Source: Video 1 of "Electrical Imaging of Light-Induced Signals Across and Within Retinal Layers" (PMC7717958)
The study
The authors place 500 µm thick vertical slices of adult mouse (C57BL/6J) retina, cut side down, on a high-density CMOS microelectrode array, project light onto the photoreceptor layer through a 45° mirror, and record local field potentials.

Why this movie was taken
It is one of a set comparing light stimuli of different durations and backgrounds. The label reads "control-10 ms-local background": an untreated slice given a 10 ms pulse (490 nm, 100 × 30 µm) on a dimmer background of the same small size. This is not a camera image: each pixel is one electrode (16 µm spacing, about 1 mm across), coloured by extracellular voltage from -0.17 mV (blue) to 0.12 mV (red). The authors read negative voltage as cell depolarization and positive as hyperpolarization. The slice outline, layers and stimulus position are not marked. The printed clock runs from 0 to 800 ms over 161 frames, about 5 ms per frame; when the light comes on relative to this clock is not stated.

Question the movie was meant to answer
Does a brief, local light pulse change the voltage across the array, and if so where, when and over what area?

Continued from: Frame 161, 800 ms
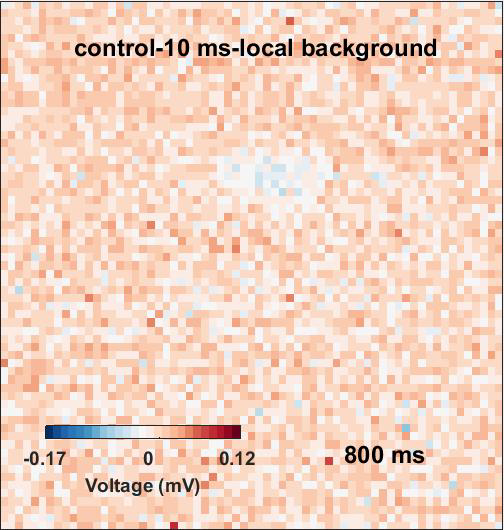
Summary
In the retina, light closes photoreceptor channels, glutamate release falls, and ON bipolar cells depolarize through mGluR6 and TRPM1. The array records summed extracellular currents, so assigning this field to ON bipolar cells is probable, not shown. The slice was quiet at 0 ms, averaging zero. A group of cells began to turn negative by about 15 ms, averaged -0.07 mV at 50 ms, and reached the -0.17 mV limit in its core by 65-95 ms. It held a plateau to about 130 ms, then declined in place at a fifth to a third of the speed of its rise, joining its surroundings by about 510-525 ms. The negative patch stayed near 190 by 110 µm at half depth, and its middle and ends rose and fell nearly together, so current built up and faded in the same cells rather than travelling. Weak negative bands extended along a curved layer to both edges of the array, and a faint positive field accompanied the response on one side. This fits slow recovery of photoreceptor glutamate, perhaps prolonged by Müller glia. A weak second negativity grew from about 590 ms and persisted at 800 ms.

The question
The movie answers this partly. Voltage clearly changes in one compact place: compare 0 ms (no patch) with 95 ms (strong patch), 200 ms (fading) and 380 ms (trace). The main response lasts nearly 500 ms and strongly covers about 190 by 110 µm, larger than the 100 by 30 µm stimulus, plus bands about 0.01-0.035 mV deep that run 400 µm or more from each end. Recordings of the same set with 160 ms or full-field light start to respond at nearly the same clock time and follow the same arc, which supports a light-locked response in one retinal layer. Light onset and position are not shown, however, and there is no unlit trial, so causation and true latency remain unproven. Retinal layer and cell type cannot be read from these frames, and clipping hides the peak.

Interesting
The second negativity, about 0.028 mV below its surroundings at 800 ms, re-forms where the first faded. It could be an OFF bipolar rebound, amacrine feedback, Müller glial current or a background response. I am fairly confident it exists, but not of its cause; the longer responses in the 160 ms recordings overlap this period and do not settle it. Longer, repeated recordings with background-only trials, glutamate or inhibition blockers, and barium for glial potassium channels would help. In mice, barium or loss of Kir4.1 removes the Müller-linked slow PIII response (PMC10351385).

The lateral bands develop within about 20 ms of the core and could reflect scattered light, horizontal or amacrine signalling, gap-junction coupling, or current guided by layers. I am confident they are real. In mouse, Cx36 couples rods to cones (PMC9170248). In a companion Cx36-knockout recording with a 160 ms local pulse the band is shorter than in the matching control, but that response is also weaker and comes from a different slice. Mapping the light spread and blocking gap junctions or lateral synapses would separate these causes.

A positive field of about 0.007-0.009 mV lies along the convex side of the layer next to the patch from 50 to about 250 ms, fading as the patch fades. It is probably a weak current source paired with the negative sink; outer-plexiform sinks with sources on either side have been proposed for the ERG b-wave (PMC10351385). Confidence is moderate because it is small, although longer and full-field stimuli give a stronger positive field on the same side. Trial-averaged current-source density before and after mGluR6 blockade would test its origin.

